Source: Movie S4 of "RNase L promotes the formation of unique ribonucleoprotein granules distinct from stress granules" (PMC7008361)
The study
The authors use human cell lines to study how the antiviral endoribonuclease RNase L, which is activated in response to foreign double-stranded RNA, relates to stress granules and other cytoplasmic RNA-protein granules.

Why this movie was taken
It follows granules formed before the double-stranded RNA response. U-2 OS cells were treated with pateamine A (100 nM, 1 h in the matching fixed-cell experiment), an eIF4A inhibitor that induces stable stress granules, then transfected with poly(I:C), a double-stranded RNA mimic. Green is most likely GFP-G3BP1, a stress granule marker. Cells are probably wild type, but genotype is not printed; the paired movie shows RNase L knockout cells. Single panel, spinning-disk confocal, 36 frames. The printed clock runs from 0 to 175 min, about 5 min per frame; its zero relative to transfection is not stated. Scale bar 15 µm.

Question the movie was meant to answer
What happens, if anything, to the number, size, shape and brightness of the G3BP1 granules over time after poly(I:C), and when?

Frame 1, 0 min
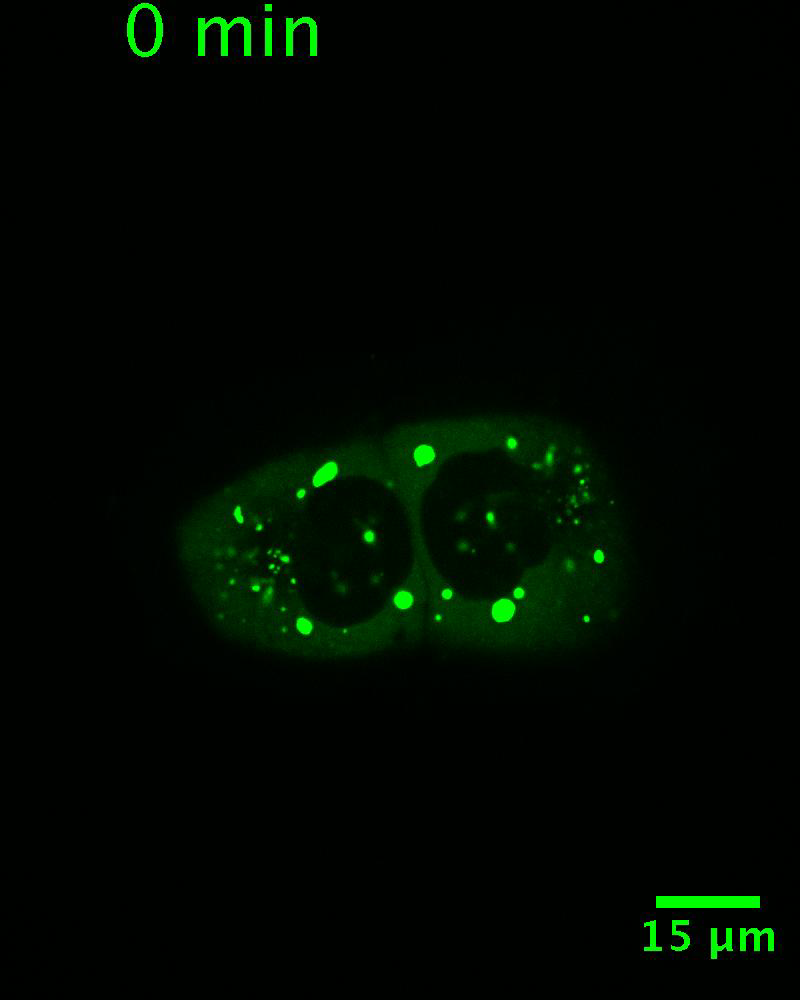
Two adjoining U-2 OS cells already hold large assemblies of G3BP1, the RNA-binding protein that crosslinks untranslated mRNAs into stress granules. Pateamine A disables eIF4A, the helicase that helps ribosomes load onto mRNA, so initiation stalls and exposed mRNAs condense with G3BP1. The biggest granules, about 2–4 µm across, are mostly rounded and lie beside the nuclei, as expected if smaller, liquid-like condensates have fused; one elongated granule may be a recent merger or squeezed against the nucleus. G3BP1 also remains dispersed through the cytoplasm, so a soluble pool coexists with the granules, and is largely excluded from the nuclei. Spots over the nuclei are probably nuclear or nucleolar signal, or granules above or below them; one plane cannot tell. Fine puncta cluster on the outer side of each nucleus, perhaps small granules or signal in an organelle-rich region.

Poly(I:C) now poses the test. In other work, double-stranded RNA activates OAS enzymes, whose 2-5A product dimerizes RNase L, which then cuts cellular RNA widely. If RNA scaffolds these granules, its loss should dismantle them; if proteins alone hold them, they should persist. Nothing yet shows that RNase L is active: the granules look intact.

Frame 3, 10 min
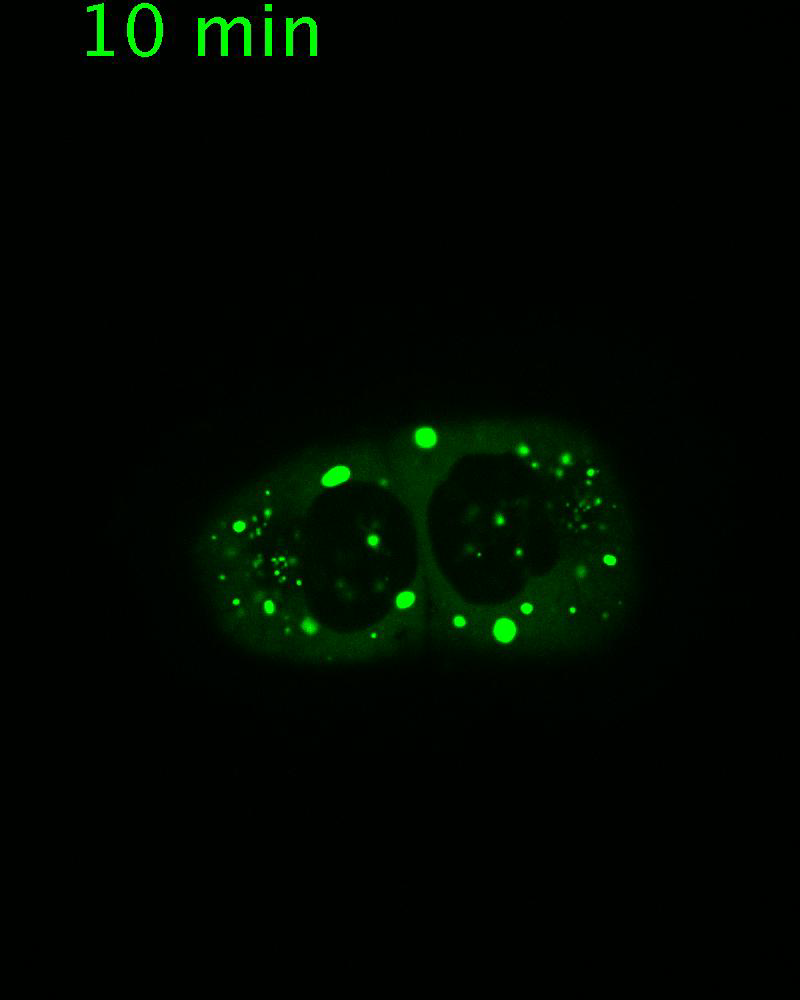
The granules are still behaving as viscous liquid condensates, with no sign of RNA-driven dismantling. Beside the left cell's nucleus, the elongated granule appears to have absorbed its small neighbour: the pair was separate at 0 min, formed a single tailed body by 5 min, and relaxed to a smooth ellipse by 10 min. This supports the recent-merger reading of its shape. Surface tension probably drives the rounding, and taking minutes suggests a dense, still-rearranging network of G3BP1 and mRNA. In the right cell, the large granule above the nucleus also loses a small bump and rounds up.

Other granules drift through the cytoplasm, and one below the left nucleus blurs, more likely leaving focus than dissolving. The dispersed G3BP1 pool falls by roughly a tenth in both cells, the opposite of net release; continued recruitment into granules, bleaching or a small change in focal plane could each contribute. Most spots over the nuclei keep their arrangement while the cytoplasmic granules shift, which favours a nuclear, possibly nucleolar, location. RNase L is probably not yet widely active, or its effect has not reached these granules.

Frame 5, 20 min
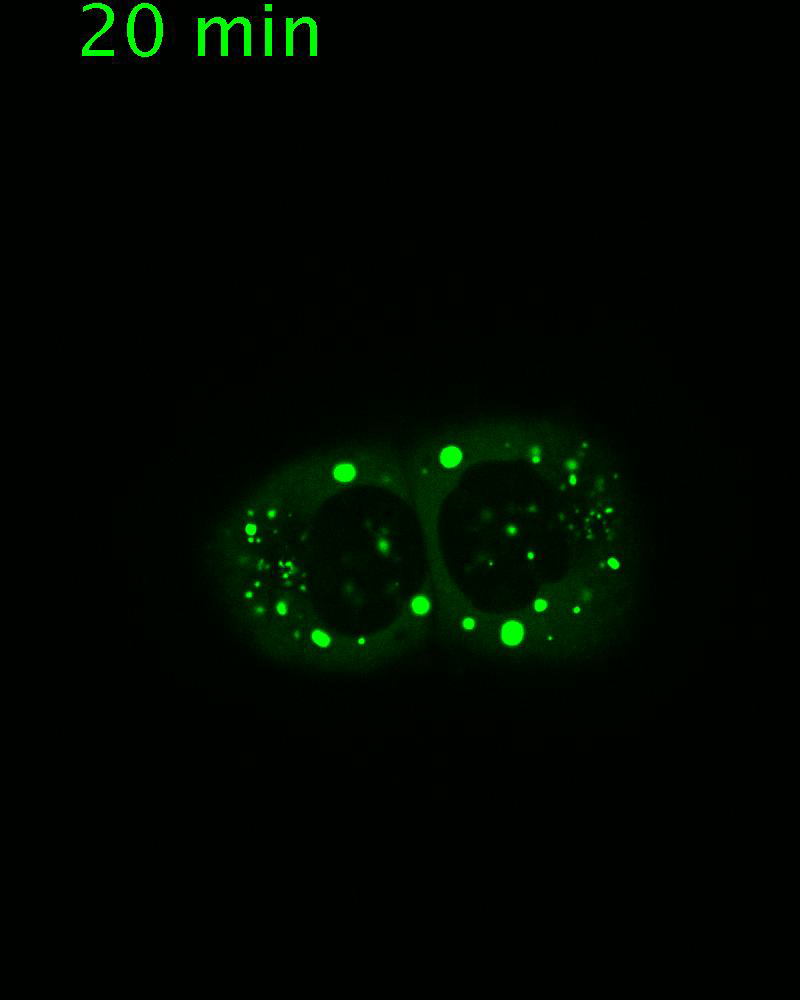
The granules keep coarsening and rounding like viscous liquids, so the mRNA–G3BP1 network inside them still seems intact. In the left cell, the merged granule above the nucleus shortens from an ellipse towards a circle, and the oval one at the nucleus's lower right edge becomes round. The first has been relaxing since its merger, so internal rearrangement takes many minutes. In the right cell, a granule just below the nucleus probably fuses with a small neighbour: it was a touching pair at 15 min and is one slightly larger round body at 20 min, though a shift in depth could mimic this.

The granule that had blurred below the left nucleus is sharp again, confirming that it had left focus rather than dissolved. Spots over both nuclei travel with them as the cells shift slightly, strengthening the nuclear reading. The dispersed G3BP1 pool keeps fading slowly in both cells while the large granules remain bright, so nothing suggests net release; any RNase L activity has not visibly weakened the granules.

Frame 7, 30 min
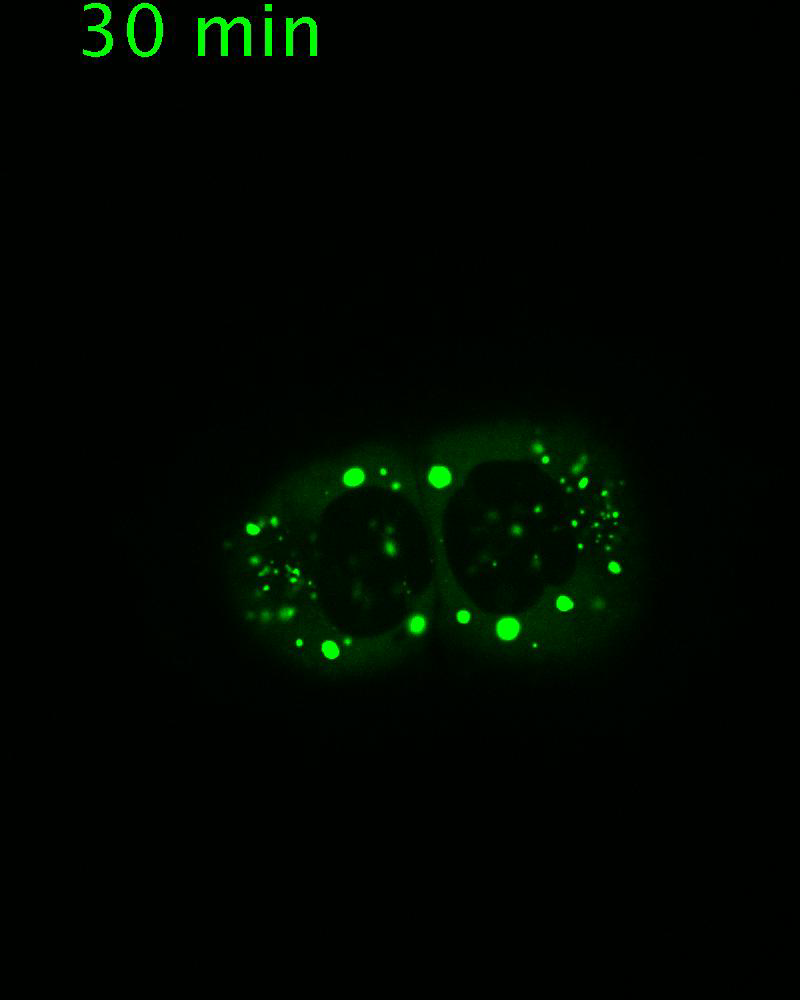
The granules remain cohesive and keep exchanging partners, so the G3BP1–mRNA network still shows no sign of collapse. At the lower right edge of the right nucleus, one granule grows as a small neighbour seen at 25 min disappears beside it, probably by fusion, although a shift in depth could contribute. Along the lower left of the left nucleus, an oval granule keeps its shape through 25 min, then becomes more compact by 30 min.

The granule above the left nucleus was nearly round at 25 min but is oval again, while its small neighbours remain separate. Its shape is therefore not governed by steady post-merger relaxation alone; crowding or cytoplasmic flow may deform it, or fusion out of plane may. The granule at the left nucleus's lower right edge softens as it moves, probably partly leaving focus.

The dispersed G3BP1 pool has now lost about a quarter of its starting signal in both cells, while the large granules stay bright. That direction is opposite to disassembly and would fit continued recruitment, though bleaching could add to it. Any RNase L activity has not yet visibly altered the granules.

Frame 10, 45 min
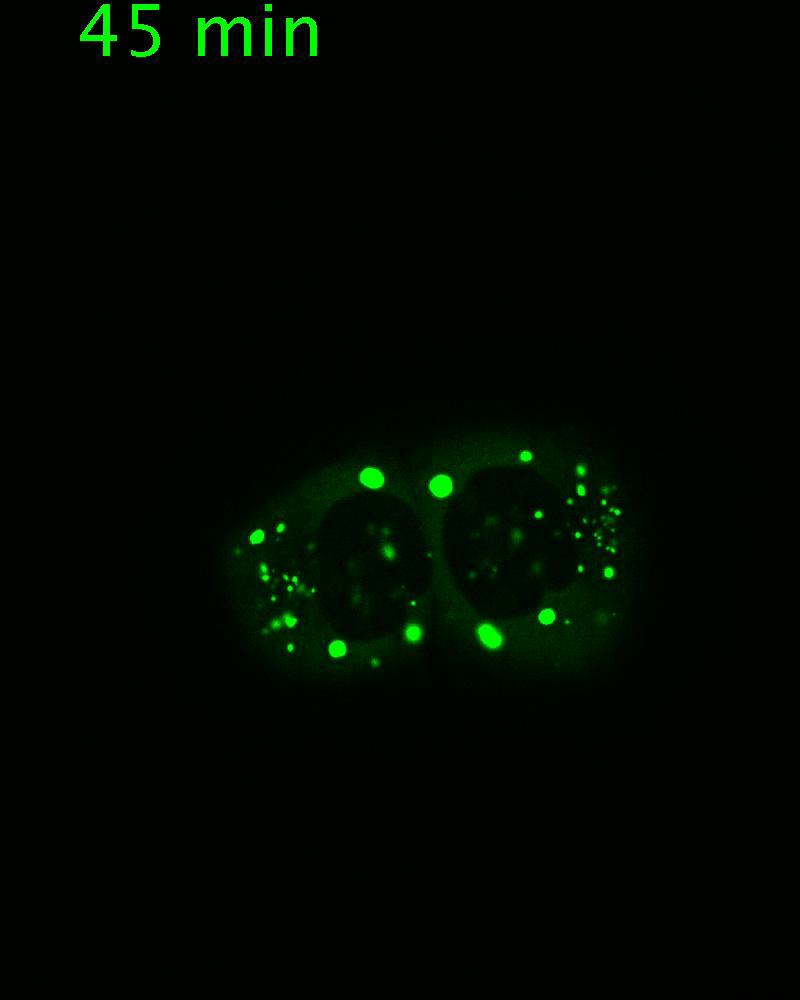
The granules are coarsening by fusion, so their G3BP1–mRNA network is still fluid and cohesive. The clearest case lies below the right nucleus. A small granule closes on the largest one through 40 min, and by 45 min a single body remains, stretched along their line of approach, as expected of a merger that has not yet relaxed. Above the left nucleus, the oval granule apparently absorbs both small neighbours in turn: it carries a short tail at 35 min, is nearly round at 40 min, and is oval again at 45 min once the second is gone. Repeated mergers can therefore explain much of its fluctuating shape.

Proximity alone is not enough: another granule in the right cell nears the largest one at 35 min, then moves away unfused. Where two bodies become one here, the falling count reflects merging, not dissolution. The dispersed pool continues to fade, more slowly, and the large granules keep their size, so there is no net release of G3BP1 to suggest RNase L activity, although saturated granule signal could hide modest G3BP1 loss.

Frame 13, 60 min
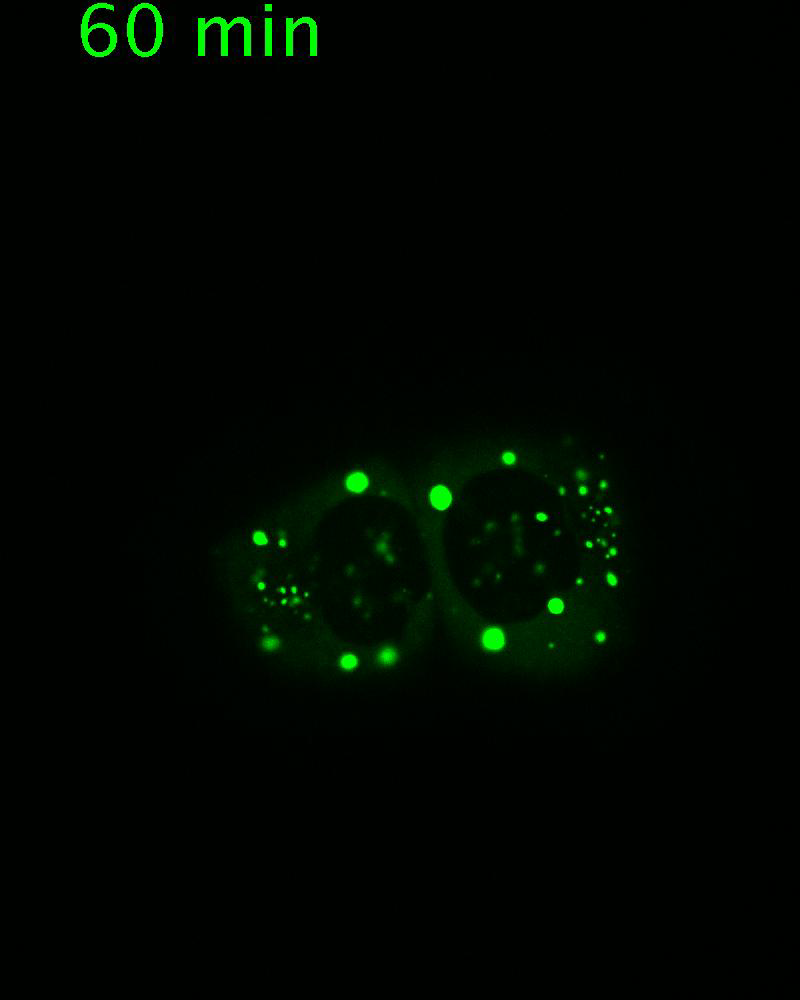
The granules finish relaxing from their latest mergers, so the G3BP1–mRNA network inside them can still flow. Below the right nucleus, the largest granule stays stretched through 50 min but is nearly round by 55 min and remains so at 60 min. It needed roughly 5–10 min to round up, as expected of a viscous condensate driven by surface tension. The merged granule above the left nucleus rounds by 50 min and keeps that shape, further supporting fusion as a cause of its earlier ovals.

Another fusion is probable at the left nucleus's lower right edge: a small neighbour disappears as the granule becomes lopsided at 50 min, then round at 55 min. Its softer outline at 60 min more likely reflects leaving focus than dissolution, because nearby granules stay compact and bright. A small granule beside it also vanishes by 60 min, but its fate is unclear.

The dispersed G3BP1 pool does not rise; its slow fade is nearly spent. There is still no visible sign of RNase L-driven disassembly.

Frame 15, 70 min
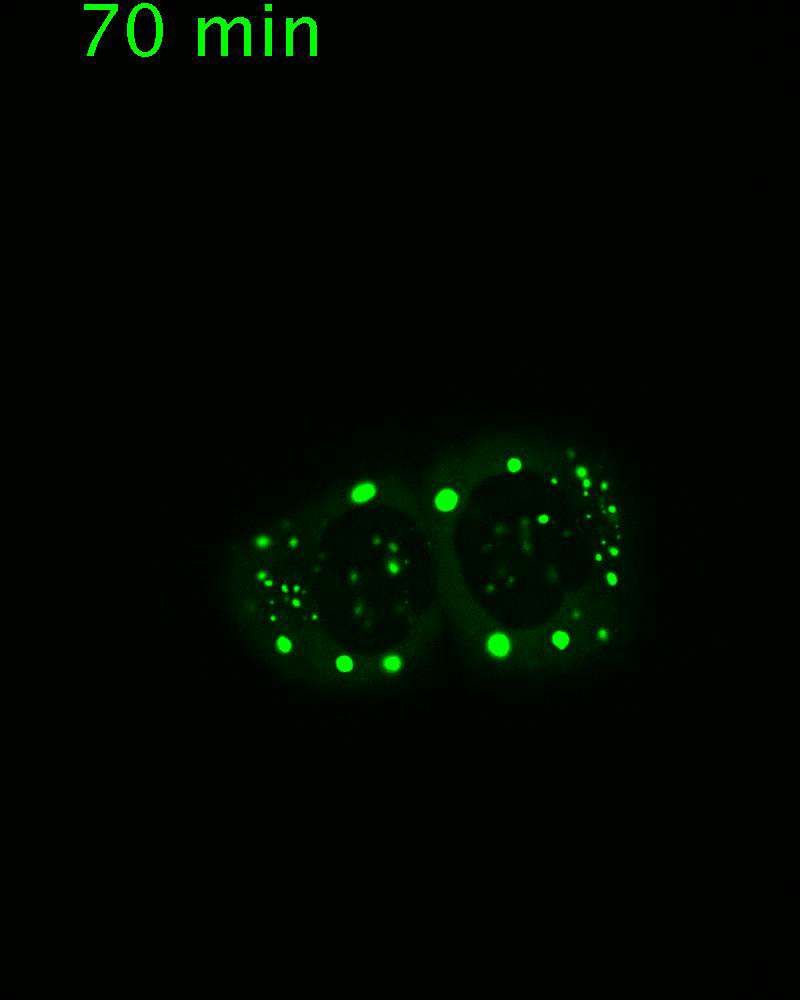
The granules still fuse and stay cohesive, so the G3BP1–mRNA network shows no sign of dismantling. In the right cell, the granule at the nucleus's lower right edge moves away from the nucleus towards a small neighbour. By 70 min the neighbour is gone and the granule is slightly larger with a blunt point on that side, probably a merger caught before it has relaxed, although a change in depth could also hide so small a neighbour.

In the left cell, the granule above the nucleus was round at 60 min but stretches steadily through 70 min, with no neighbour large enough to account for it. Visible fusion therefore cannot explain all its oval phases; crowding, flow or an out-of-plane merger probably contributes.

The softened granule below the left nucleus is bright and compact again, confirming that it had left focus. It nears its neighbour at 65 min, then separates without fusing. The dispersed pool has settled at its lowest level, roughly three-quarters of its starting signal in the right cell and less in the left, while the large granules are as big as at the start. Nearly all visible change has therefore favoured the condensed state, and RNase L action remains undetected.

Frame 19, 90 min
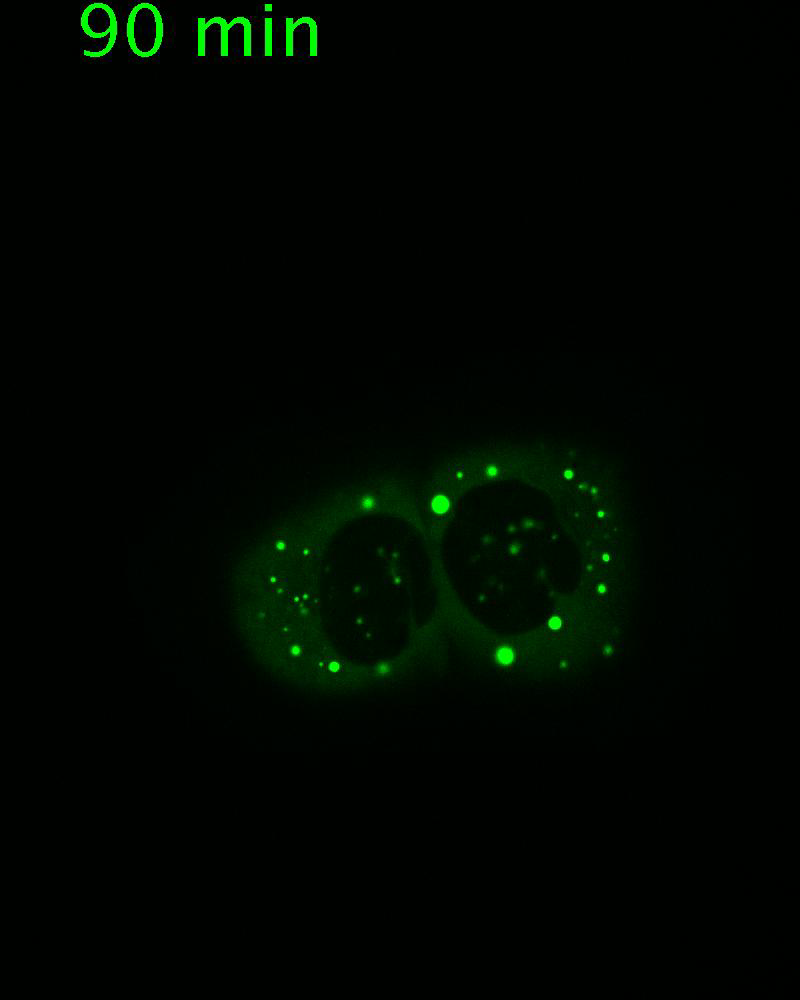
The granules now dissolve, releasing G3BP1 into the cytoplasm. The left cell leads: its granules have already shrunk by 75 min, and its dispersed pool climbs from 75–80 min. The right cell follows about 5 min later, its granules shrinking from 80 min and its pool rising from about 85 min. The granule above the left nucleus falls from about 3.4 µm to about 2 µm, softened by focus at 90 min but clearly smaller. Focus drift could blur individual granules, but neither it nor bleaching readily explains shrinkage with a rising pool in both cells.

The granules stay round as they lose material. The largest one, below the right nucleus, is two-lobed at 75 min, probably from a merger, yet rounds up by 85 min. Molecules therefore probably leave while the network still flows, rather than the granules breaking into fragments. Fine puncta persist while the large granules shrink.

This fits RNase L cutting the mRNA that bridges G3BP1, although RNA is not imaged. In other work, RNase L activation disassembles stress granules that had already formed [PMC11234502]. Restored translation is less likely, since pateamine A binds eIF4A irreversibly [PMC5744162]. The largest granules survive, so disassembly is incomplete.

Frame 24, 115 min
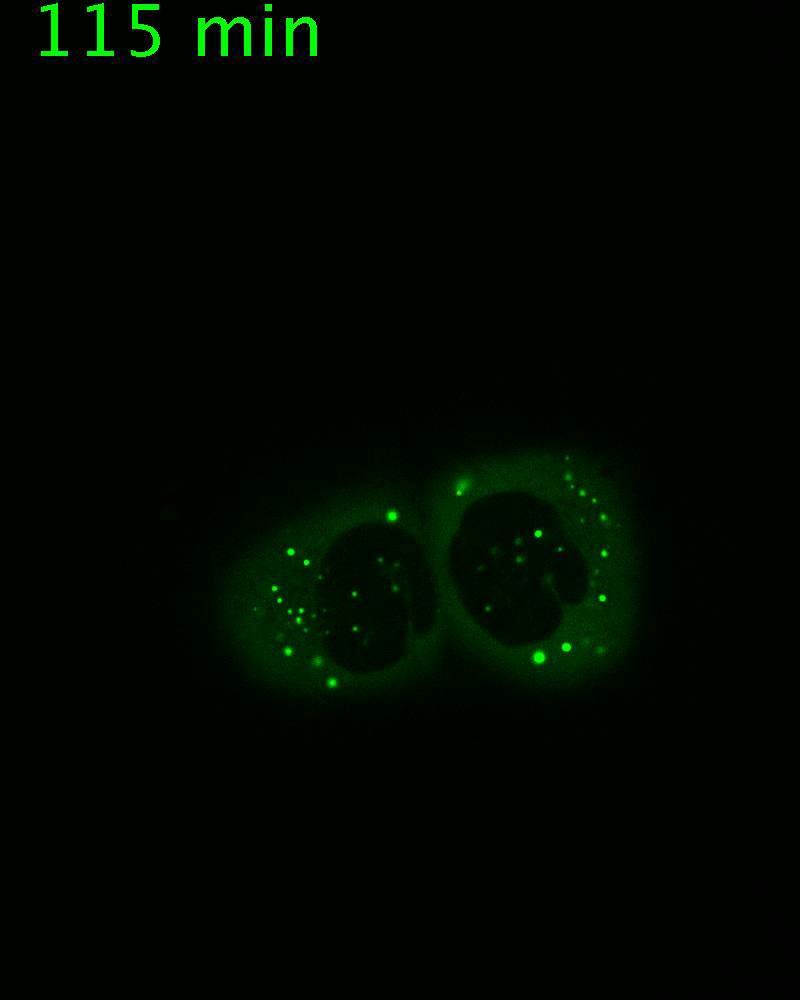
The G3BP1 granules keep dissolving, and the largest ones that had survived until 90 min now shrink too. In the right cell, the biggest granule below the nucleus falls from about 3.0 to 2.1 µm across, losing almost a third of its diameter and so about two-thirds of its volume; the one at the nucleus's lower right edge also shrinks, and the one at its upper left edge is clearly smaller when sharp at 110 min. In the left cell, already further along, the granule above the nucleus is bright and compact at 95 min and still shrinks a little, to about 1.7 µm. The shrinkage is gradual and the granules stay mostly round, without splitting, which fits progressive loss of bridging mRNA, as RNase L cleavage would cause. The dispersed pool keeps rising in the right cell until about 100 min, then stays high in both cells, consistent with released G3BP1 remaining soluble.

Fine puncta persist in both cells. They could be remnants of stress granules or RNase L-dependent bodies, which in other work remain after preformed stress granules disassemble [PMC9058542]; G3BP1 alone cannot distinguish these.

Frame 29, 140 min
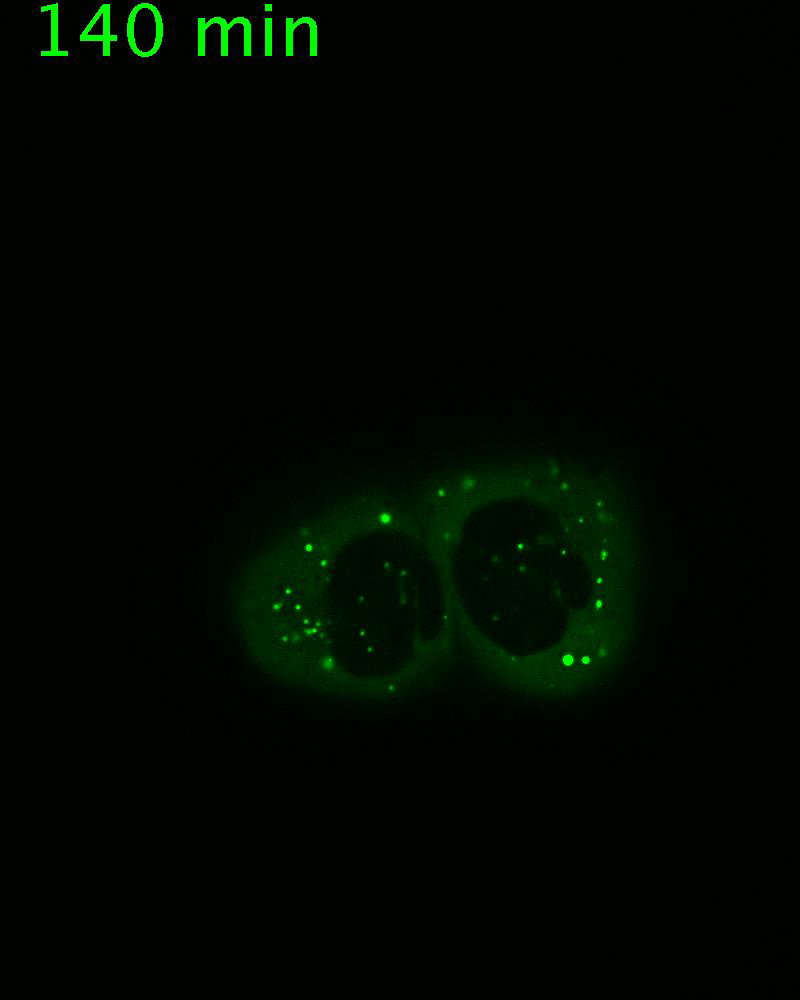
Granule dissolution slows to a near plateau: what remains is a few compact granules and many fine puncta, with the dispersed G3BP1 pool still high. In the right cell, the largest granule below the nucleus goes from about 2.1 to 1.8 µm, still a loss of more than a third of its volume, but most of that comes before 130 min. The granule above the left nucleus holds its size, blurring briefly at 135 min before sharpening. Probably the easily cleaved bridging mRNA has been lost, leaving protected RNA or protein contacts holding the remnants, though neither is imaged.

The bright granule below the left nucleus comes up against a dim neighbour at 120 min. By 125 min neither is distinct. A soft body lies there later, briefly drawn out at 135 min, so fusion, dissolution and loss of focus all remain possible.

Contact is no longer clearly leading to mergers. The right cell's largest granule drifts close to its neighbour by 140 min yet both stay round and separate, and the small granule touching a soft body at the nucleus's upper left moves away. The fine puncta shift but neither grow nor visibly coalesce, so they are stable over this interval.

